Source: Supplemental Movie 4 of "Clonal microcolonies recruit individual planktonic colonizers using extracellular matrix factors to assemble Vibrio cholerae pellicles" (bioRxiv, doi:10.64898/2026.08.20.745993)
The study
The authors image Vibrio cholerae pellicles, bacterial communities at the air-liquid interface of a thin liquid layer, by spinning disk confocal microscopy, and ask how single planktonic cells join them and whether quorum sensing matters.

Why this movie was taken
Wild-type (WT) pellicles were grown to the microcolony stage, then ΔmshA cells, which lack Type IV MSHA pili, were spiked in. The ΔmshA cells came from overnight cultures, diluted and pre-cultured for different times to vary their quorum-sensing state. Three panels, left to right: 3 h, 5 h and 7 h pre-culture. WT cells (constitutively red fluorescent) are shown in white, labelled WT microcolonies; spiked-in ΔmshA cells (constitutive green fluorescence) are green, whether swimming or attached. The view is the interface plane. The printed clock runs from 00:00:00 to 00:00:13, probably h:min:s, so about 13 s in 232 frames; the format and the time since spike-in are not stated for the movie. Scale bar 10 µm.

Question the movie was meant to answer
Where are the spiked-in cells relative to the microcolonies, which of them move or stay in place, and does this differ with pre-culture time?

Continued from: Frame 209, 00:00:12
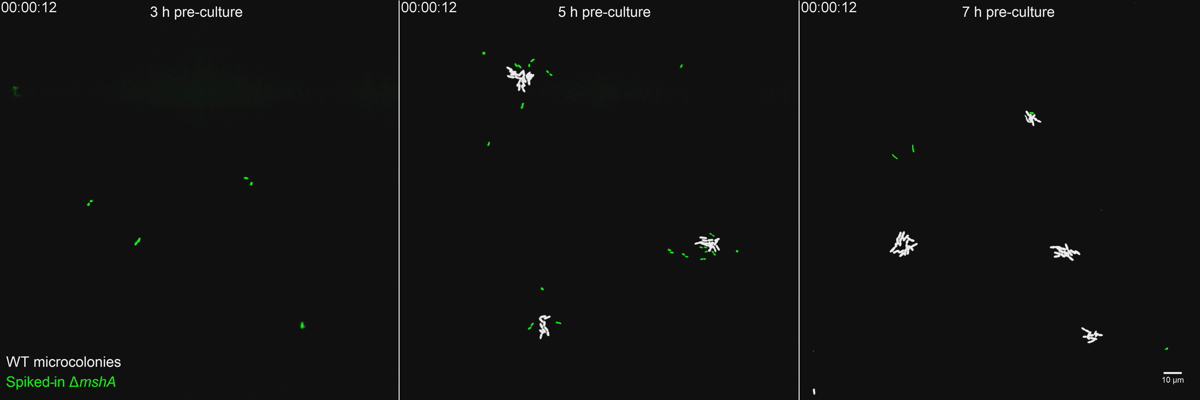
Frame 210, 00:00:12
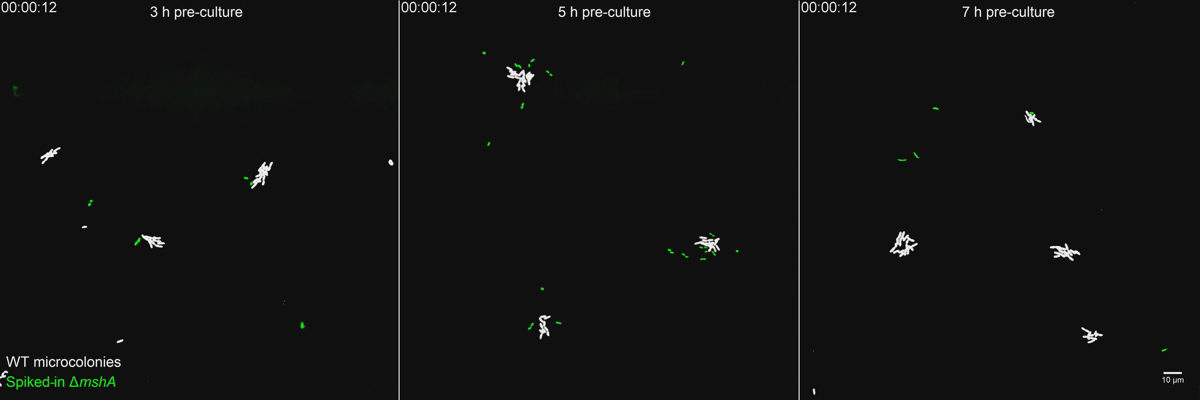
With 3 h pre-culture, the WT cells reappear in every cluster and singly, in the same arrangement, so the second blackout was again a dropout of the reporter and the colonies never dispersed. The ΔmshA residents kept their places throughout. A WT rod again covers one end of the nearer cell beside the right-hand cluster, while its partner lies clear. The isolated pair, which touches no visible WT cell, rocks by about 10-15° without moving off. Whatever holds these residents keeps them in place, with or without visible contact, but does not clamp their orientation.

After 7 h, both neighbouring swimmers advance about 4-5 µm while their bodies swing counterclockwise. That adds two more cells to the common handedness expected beside the interface. Another ΔmshA cell appears some 50 µm from the upper cluster, probably having entered the plane, and the one beyond the lower cluster shifts about 2 µm. None is near enough to a WT edge to test capture; the cell on the upper cluster stays held.

After 5 h, residents hold while the distant circling cell moves about 2 µm.

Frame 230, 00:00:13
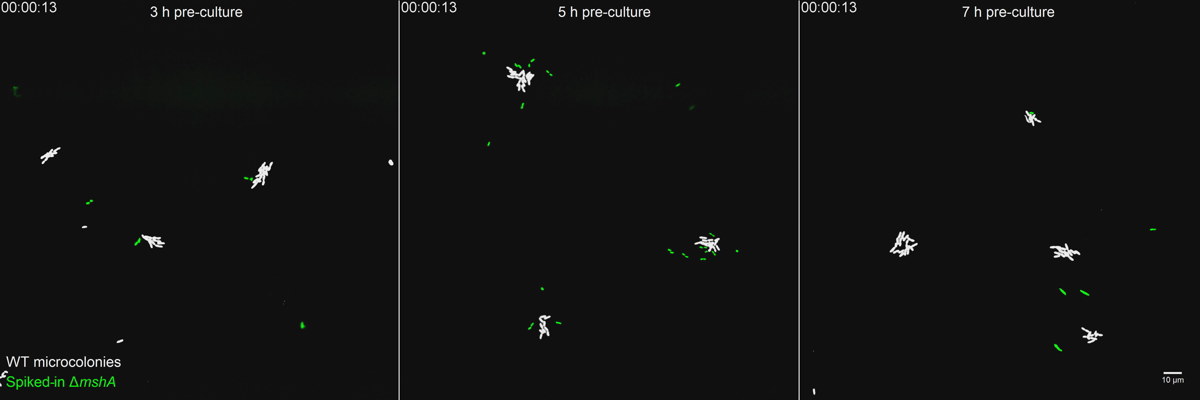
After 7 h, ΔmshA cells swim through the gaps between WT clusters and still none is seen to join. One runs straight to the upper cluster at about 75 µm/s, dims as it comes within about a micrometre of its edge, and drops from view there. It may have passed beneath or left the plane; it does not add a visible resident. Two now lie side by side below the right-hand cluster, and a third beside the lower one, about 14-18 µm from WT cells and too briefly present to call attached. The held cell has stayed throughout.

After 5 h, the distant cell traces most of another counterclockwise loop while a second swimmer passes nearby, bending the same way. Seeing both at once confirms one circling cell plus a passer-by. Residents around all three clusters hold.

After 3 h, the mobile cell beside the right-hand cluster swings back off its place on the WT edge around its stationary neighbour, and the isolated pair keeps rocking. Neither leaves, which points to a flexible hold.

Over 13 s, residents dominate after 3 h and 5 h, swimmers after 7 h. This fits a quorum-sensing shift, but single fields cannot establish one.

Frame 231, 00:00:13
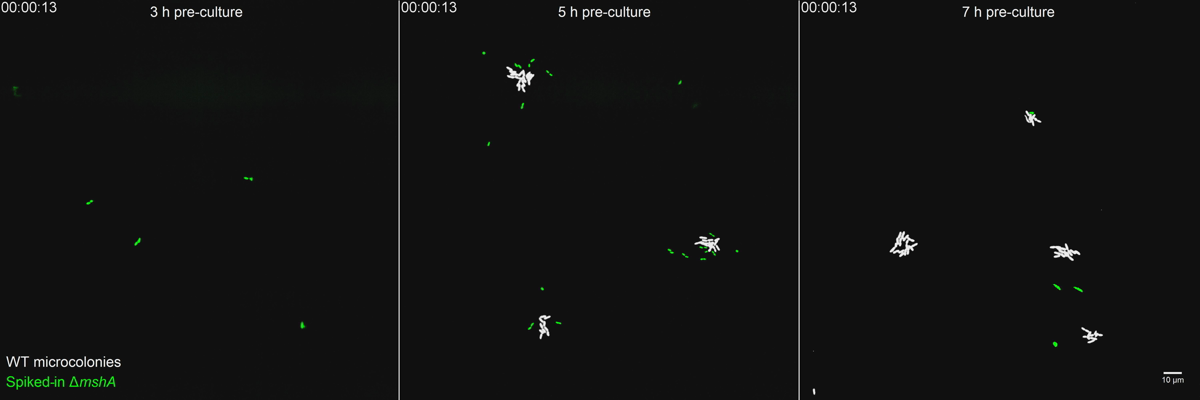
With 7 h pre-culture, the last ΔmshA cells near the WT clusters prove to be swimmers rather than recruits. The two neighbours below the right-hand cluster each advance about 3-4 µm in the same direction, while their bodies appear to swing slightly counterclockwise, the usual turn beside the interface. They stay about 15 µm from that cluster, so capture is not tested. The cell beside the lower cluster shifts 2-3 µm and shortens to a compact spot, probably tipping end-on and perhaps leaving the plane. The swimmer far to their right is gone, while the upper cluster's cell remains held.

With 3 h pre-culture, the WT reporter disappears everywhere at once for a third time, almost certainly another signal dropout. The ΔmshA residents keep their places and poses throughout.

After 5 h, residents hold around all three clusters, the circling cell moves about 2 µm, and the passer-by nearly fades, probably leaving the plane.

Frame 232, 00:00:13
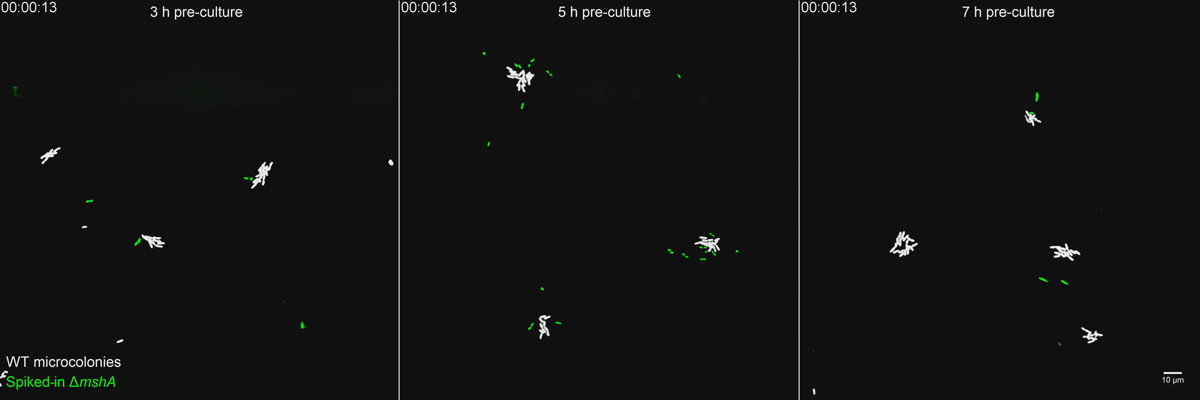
With 7 h pre-culture, ΔmshA cells keep exploring the space around WT clusters without any visible recruitment. The two neighbours below the right-hand cluster swim on together along nearly parallel paths, each by about 9-10 µm, and the nearer one closes to about 13 µm from the cluster, still no contact. The 5 h circling cell also advances twice its usual step, so this interval is probably about twice as long rather than the cells suddenly faster. A swimmer appears about 7 µm above the upper cluster. It may be the cell that dropped from view at that cluster's edge just before, having passed beneath, because the distance fits ordinary swimming; one frame cannot show whether it stays. The compact cell beside the lower cluster almost fades, supporting departure from the interface plane, while the held cell remains.

With 3 h pre-culture, the WT cells return in place, confirming a third reporter dropout. The isolated ΔmshA pair, touching no visible WT cell, pivots by roughly 20° without moving away, the same kind of rocking it has shown all along, which fits a flexible hold, perhaps by matrix or the interface itself.

After 5 h, residents hold and the passer-by is gone.

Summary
At the air-liquid interface, WT microcolonies stay in place while ΔmshA newcomers are either held or swim past. In the 5 h panel, residents around all three clusters, plus one isolated cell, persist from 0 to 13 s, most within about 0.2 µm, while a few others swim. In the 3 h panel, a smaller set of residents persists, some beside WT clusters and some touching no visible WT cell, and two pairs there rock or swing without leaving; the few swimmers appear near 6 s and 10 s. In the 7 h panel, swimmers moving at roughly 45-90 µm/s keep replacing one another, and only the cell at the upper cluster's edge stays throughout. Opposite headings and curved runs show flagellar propulsion rather than flow. Some 7 h swimmers reach or graze WT cells: one pauses for about 0.4 s beside the left-hand cluster and drops from view at its edge near 2.5 s, others skim past or overlap a WT cell and move on, and one vanishes at the upper cluster's edge near 13.7 s. The brief losses of signal in the 3 h panel reversed with the cells still in place, so they were not dispersal. Because residents lack MSHA pili, something else, perhaps matrix or the interface itself, must hold them.

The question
Partly answered. Within these fields the difference is clear: 5 h cells gather mainly at and around microcolonies and mostly stay; the few 3 h cells also mostly stay, beside clusters or alone; 7 h cells are scattered and almost all move. The frames at 0, 3, 10 and 13 s show this by the persistence of 3 h and 5 h cells and the turnover of 7 h cells. The movie cannot show how residents arrived, whether quorum sensing caused the difference, or what losing MSHA pili changes, because it has one field per condition, unknown cell input and time since spike-in, and no spiked-in WT. WT cells also hide anything overlapping them, so a 7 h cell lodged under a cluster would be missed. Whether the last swimmer near the upper 7 h cluster stays is unresolved.

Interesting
First, several 5 h residents sit up to about 10-15 µm from a cluster with no visible contact. One explanation is matrix adhesin shed by the cluster: in other work Bap1 and RbmC bind Vibrio polysaccharide (PMC10102183) and keep pellicles at the interface (PMC9561665). In the companion Movie 3, with added Bap1 lacking its 57-residue loop, four ΔmshA ΔrbmC Δbap1 cells stay put for 14 s while no ΔmshA ΔvpsL cell does, which fits a polysaccharide-dependent hold. The halo is clear, its cause here uncertain. Labelling the adhesins, and spiking into adhesin-deficient colonies, would test it.

Second, swimmers whose turns could be followed curve counterclockwise about six times as often as clockwise in the 7 h panel and almost always in the 5 h panel, where one cell circles for at least 7 s. E. coli at an air-liquid interface shows a similar bias (PMC5822344), so hydrodynamic coupling to the interface is likely. The clockwise minority, including one 7 h cell that loops nearly twice in the first 2 s, may be swimming backward, which is only a guess. Labelling the flagellum and comparing depths and nonreversing chemotaxis mutants would test both.

Third, two 3 h pairs move without leaving: the isolated pair rocks over tens of degrees throughout, and beside the right-hand cluster one cell swings in abrupt steps around a fixed neighbour, onto the WT edge and off again. This suggests a flexible tether, looser than that of the 5 h residents. I am confident of the movement but not of the mechanism. Longer tracking, gentle flow, and flagellar or matrix mutants could separate a working flagellum from thermal motion.

